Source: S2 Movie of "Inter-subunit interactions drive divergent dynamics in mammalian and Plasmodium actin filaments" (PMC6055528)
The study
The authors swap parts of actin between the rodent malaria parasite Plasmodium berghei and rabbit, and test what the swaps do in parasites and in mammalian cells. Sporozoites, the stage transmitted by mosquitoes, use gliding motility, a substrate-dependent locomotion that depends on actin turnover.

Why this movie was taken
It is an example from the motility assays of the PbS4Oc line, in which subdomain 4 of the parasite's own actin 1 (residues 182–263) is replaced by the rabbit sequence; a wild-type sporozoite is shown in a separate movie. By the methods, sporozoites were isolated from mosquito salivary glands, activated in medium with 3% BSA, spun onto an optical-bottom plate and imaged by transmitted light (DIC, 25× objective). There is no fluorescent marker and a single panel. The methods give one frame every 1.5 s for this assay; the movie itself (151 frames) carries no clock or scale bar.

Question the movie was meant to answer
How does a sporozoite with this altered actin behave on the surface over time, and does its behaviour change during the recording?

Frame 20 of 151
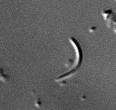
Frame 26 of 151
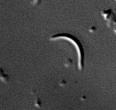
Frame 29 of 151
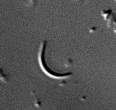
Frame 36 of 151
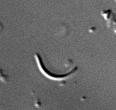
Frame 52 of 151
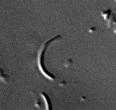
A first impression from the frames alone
Front-held, rear-held and mid-body stalls may all be one sticky substrate patch met by different parts of the cell. Frames: the stalls recur in one sector of the circle. In frames 13-17, 29-36 and 86-91 the apical end halts on the arc by the two fixed particles. In frames 20-25 the held rear tip lies about where the apical end had just been held. In frames 101-110 the middle of the body lies beside the particle, and the last slow step before the flip (frame 133) again has the front beside it, in nearly the pose of frames 36 and 91. Inference: the apparent switch between front and rear adhesion failure could be one spot of shed adhesin, debris or a surface defect passing along the body. That would weaken the reading that the stalls come from chimeric actin. Caution: the body covers nearly half the circle, so overlap by chance is likely, and frames 36-73 and 111-131 pass the same arc without a long stall. The patch would then only matter when grip or force balance is marginal.

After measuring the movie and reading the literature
Sticky-spot explanation for parasite pauses lacks support
A malaria parasite with altered actin pauses as it circles, and although all five of its long pauses overlap one side of the circle, that much overlap is expected fairly often by chance for such a long cell, and one movie cannot settle whether a sticky spot on the surface contributes.

The tests that would settle this, many cells on clean glass and imaging of contacts, cannot be run on one mutant movie. The one that can, pause positions against a chance null, does not support the finding.

The pauses are real. The mutant makes 38 slow steps of 133, the wild-type cell 1 of 100 with the same tracker. Five pauses are long.

All five do overlap: some part of the body lies within 5 px of the upper particle in 5 of 5, where 2.5 is expected (p=0.026). But the particle was chosen after seeing the pauses, and the body covers 167 degrees of the circle. Five random poses from this cell's own path share some surface point 29% of the time at that radius. Front-tip clustering gives p=0.067, and adding short stops and reversals gives 6 of 9, p=0.23. The finding left out the reversal at 81-83, body 18.5 px away, and a stop at 94-96, 9.3 px away.

A patch should hold what lies on it. In 2 of 5 pauses it does not: the rear slides 4.7 px in 21-25, and in 101-110 the middle creeps 12.3 px past the particle. The cell passes the particle on all 13 laps. Outside the long pauses it does so at 43 degrees per frame against 44 elsewhere. That rules out constant drag, not occasional catching. The wild-type cell crosses its own particle without slowing.

Some results favour a patch. With pauses included, frames near the particle are slower (32 against 42 degrees; 27 of 75 slow against 11 of 58). The front sat at 299-339 degrees in 3 of 5 long pauses. An any-part patch would be found by the angle test only 38% of the time. Bunching of pauses in time, which would favour a cell-state cause, is not significant (p=0.115).

I first read the pauses as front-anchored and withdraw that: the front moves less than the rear in 28 of 38 slow steps but also in 72 of 95 moving ones.

The paper already reports pausing, reversal and rear detachment, counted in 48 mutant and 234 wild-type cells; three combined residues reproduce it, double mutants do not, and coronin reduces it. Those counts, not this movie, link pausing to actin. Coronin-null cells that move over a single adhesion site are a known relative. For this cell, ordinary stop-go gliding is likeliest (about 75%), with a front-catching spot possible. Cause is untested.

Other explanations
1. One sticky or defective patch meeting any part of the body (the finding). FOR: 5 of 5 overlap; frames near the particle slower overall. AGAINST: scan-corrected p=0.29; no pinning at the particle in 2 of 5 pauses; reversal and stop elsewhere; no drag on ordinary passes. LIMIT: the body spans 167 deg, and the front-angle test would detect such a patch only 38% of the time with five pauses, so it is not excluded. About 10%.

2. A spot that catches the front and biases where an already marginal cell stops. FOR: in 3 of 5 long pauses and in 132-133 the front is at 299-339 deg; it stayed 6, 9, 5 and 4 frames in that sector on four of 13 laps and 1-2 on the other nine. AGAINST: 2 of 5 long pauses (front at 20 and 64 deg) lie outside; R p=0.067. About 14%.

3. Tracking or imaging artefact. AGAINST: 1 of 100 slow steps in wild type by the same tracker; pauses plain by eye. About 1%.

4. Decline before the flip at 135. AGAINST: frames 111-131 run at a median 43-44 deg/frame. Unlikely for the long pauses.

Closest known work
Nearest: PMC6055528 (source, opened), which reports and counts the pauses and reversals of this line using this movie. Left as new: only the position test, which is null.

PMC4943629 (coronin-null sporozoites, opened at passages): cells detach or move back and forth over a single adhesion site. Same: intrinsic adhesion failure on glass. Differs: knockout, not chimeric actin; no recurring surface spot described in the passages read.

PMC12583564 (CSP repeat mutants, opened at passages): reflection interference shows contact sites forming at the front, moving rearward and disassembling, and one small persistent site in patch gliders. Differs: other mutants, contacts imaged.

PMC12884444 (traction force, opened at passages): force drops precede speed peaks, read as rupture; adhesion impedes motion. Differs: no pausing mutant.

Seven searches returned no title or opening on repeated stalling at one surface spot.

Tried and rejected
Front-anchored pauses: withdrawn, because the same front/rear asymmetry is present during normal motion (wild type 32 of 100 steps). The first surface scan (p=0.81) used a 4 px radius while the particle test used 5 px; a check repeats it at 4, 5 and 6 px and replaces it. First segmentation failed, rerun in a check. Automatic particle positions in a check were wrong; wild-type near/far numbers there were discarded and redone at a visually set position; the mutant position (68.5, 71) was set by eye throughout. The second PbS4Oc cell creeps about 9 px in frames 76-116 over another particle, so it favours neither side. A few midlines are short (e.g. 62, 74). Frames 135-151 were not tracked.

